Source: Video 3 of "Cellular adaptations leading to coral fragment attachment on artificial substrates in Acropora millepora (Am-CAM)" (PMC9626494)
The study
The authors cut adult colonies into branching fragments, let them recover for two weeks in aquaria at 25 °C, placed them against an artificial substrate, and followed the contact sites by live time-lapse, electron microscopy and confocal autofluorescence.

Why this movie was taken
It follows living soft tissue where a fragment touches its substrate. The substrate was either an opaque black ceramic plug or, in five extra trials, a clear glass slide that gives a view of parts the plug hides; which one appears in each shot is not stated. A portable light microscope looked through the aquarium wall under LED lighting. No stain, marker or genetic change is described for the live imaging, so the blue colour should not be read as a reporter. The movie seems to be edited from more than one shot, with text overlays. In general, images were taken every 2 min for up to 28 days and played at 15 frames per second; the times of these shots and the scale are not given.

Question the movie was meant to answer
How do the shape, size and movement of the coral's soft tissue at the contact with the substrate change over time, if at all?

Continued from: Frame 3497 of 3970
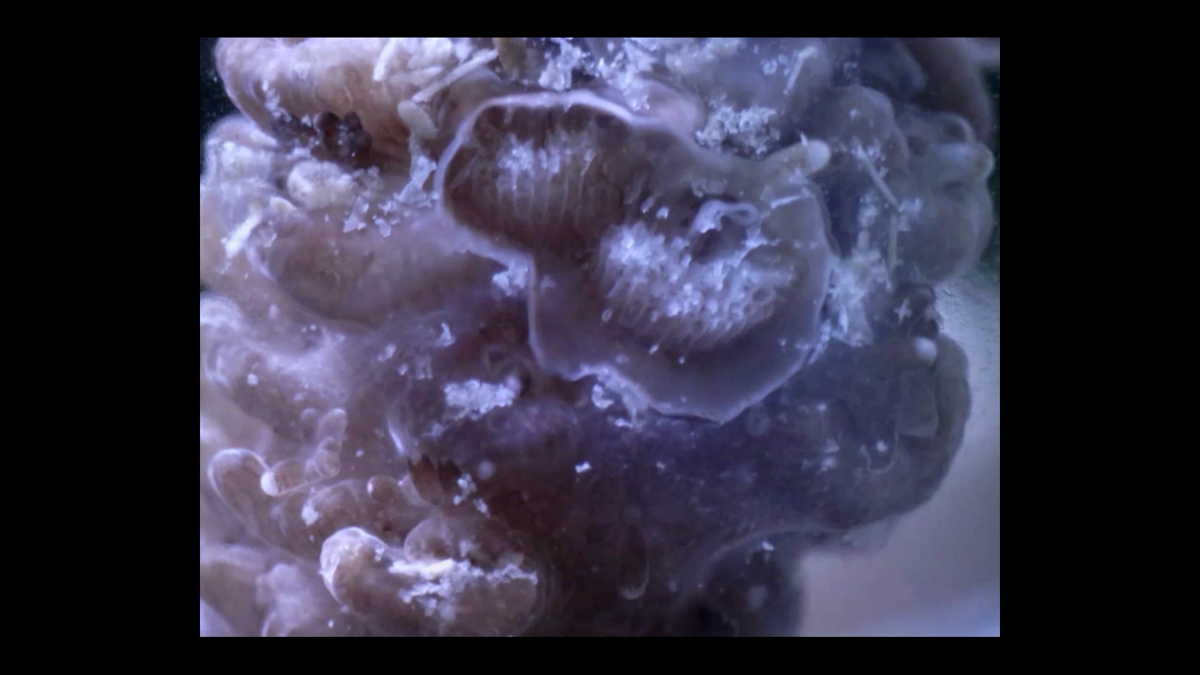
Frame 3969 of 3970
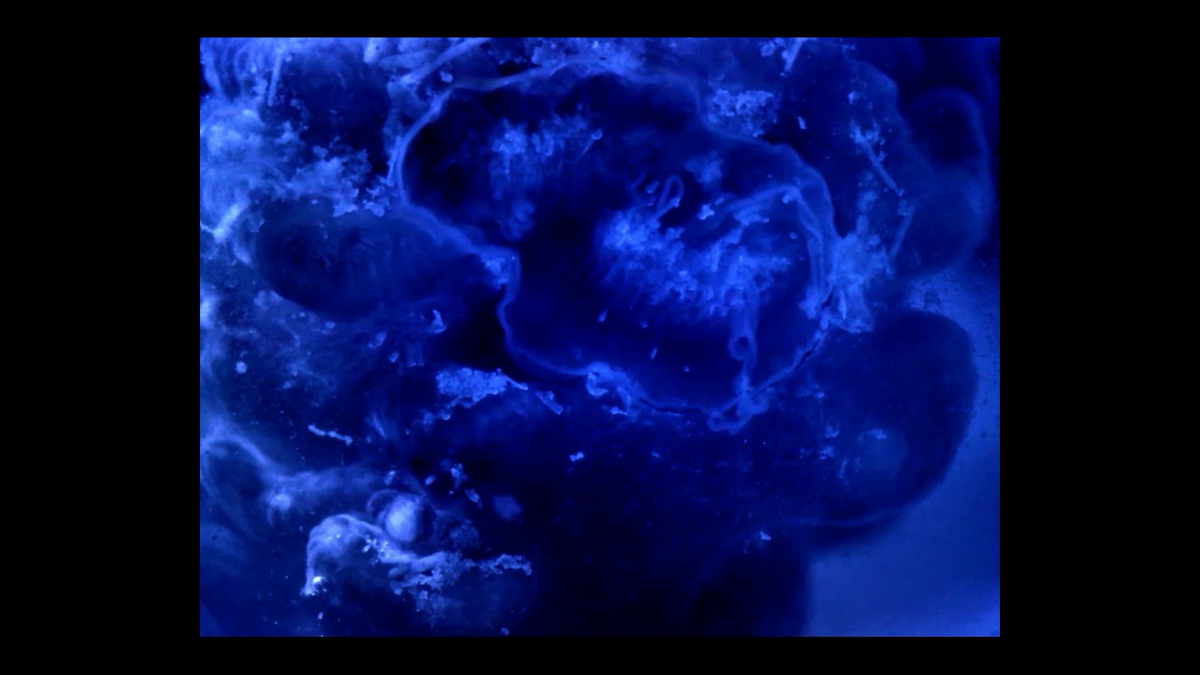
The coral ends the movie still extending its joined sheet while its digestive organs keep working at the opposite margin. The coenosarc advances mainly along the outer side of the neighbouring patch, where the rim moves clearly away from its stationary grains and stays out in both lightings. The whole sheet gains about a sixth in area over two lit phases, probably days, consistent with epithelial spreading, though cell division could contribute.

Mesenterial filaments appear first over both grainy areas, then, once the blue phase is under way, inside the advancing edge and as a large tangle beyond the lower rim. The tangle mostly clears, yet strands still run from the wound to that rim and coil there. The rim persists without advancing, so these filaments neither caused lasting detachment nor, as I suggested, visibly prepared ground for advance there. Enzyme action remains inferred.

Overall, this site shows a lasting, locally adjusted hold by soft tissue. The persistent wound grains leave skeletal attachment unproven.

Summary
The coral's coenosarc joins polyps over the skeleton; muscle and shared gut fluid reshape it quickly, whereas lasting spread takes far longer. Elapsed time cannot be read from frame numbers. The lamps ramp from blue to white and back about 6 times at the first site and 12 at the second, with jumps inside blue phases. If each cycle is one day with its night cut, the sites cover about 6 and 12 days. At 2 minutes per frame the later cycles last about 10 hours, matching the 10-hour day of this laboratory's later work (PMC12567118); earlier cycles have half as many frames.

At the first site (frames 1–1329), polyps repeatedly withdrew and refilled, also under a steady warm lamp that was probably night. An upper rim moved a short way onto the substrate by frame 825 and broadened into a persistent sheet by 1281, while a lower lobe pressed and retreated.

At the second site (1337–3969), filaments swarmed over grain-crusted lips. A bright-rimmed sheet spread around one lip by 1833 and held to 1881. It was dented but not smaller by 2009, joined a neighbouring patch by 2505 while losing about a tenth of the combined area, then regrew. By 3969 the joined sheet covered about three times the original sheet's area at 1881. Spreading and inflation probably drove this, with adhesion holding the gains; cell division cannot be judged.

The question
The movie answers this partly. Soft tissue at the contact does change shape, size and position. It inflates and retracts reversibly within a few views (921, 1329), and also enlarges lastingly over several light cycles (1833, 3001, 3969). The second site shows this best: two contacts became one larger sheet, and ground lost around 2505 was largely regained. The first site shows one small advance (825) and a persistent sheet (1281, 1329). Firm adhesion is inferred from lack of recoil, autolysis from filaments plus an overlay, and skeletal attachment is not shown. Missing scale and cut time prevent true rates.

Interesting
First, mesenterial filaments repeatedly crossed the wound and left past the sheet's rim (2505, 3001, 3497, 3969). The largest outbreaks cluster around blue phases and suspected night cuts, so they may be mainly nocturnal. The sheet partly detached once while they swarmed, yet otherwise survived. They may digest biofilm or debris while sparing most self tissue. I am fairly sure they are filaments, but unsure what they do. Protease-sensitive films on the glass, filming through the night, and histology of the exit points would test this.

Second, the contact lobe folded and refilled while nearby crowns stayed extended (921), and the contact polyp stayed closed while its neighbours refilled (1113). This suggests local control of muscle and canal fluid; I am moderately confident. Tracking particles in the canals, with local muscle relaxants, could separate the two.

Third, the border between neighbouring patches disappeared, leaving one rim (2505, 3969). Epithelia and mesoglea may have fused as self, but overlapping sheets could look similar, so I am only moderately confident. Electron microscopy across the former border, or paired contacts from the same and different genotypes, would test fusion and recognition.

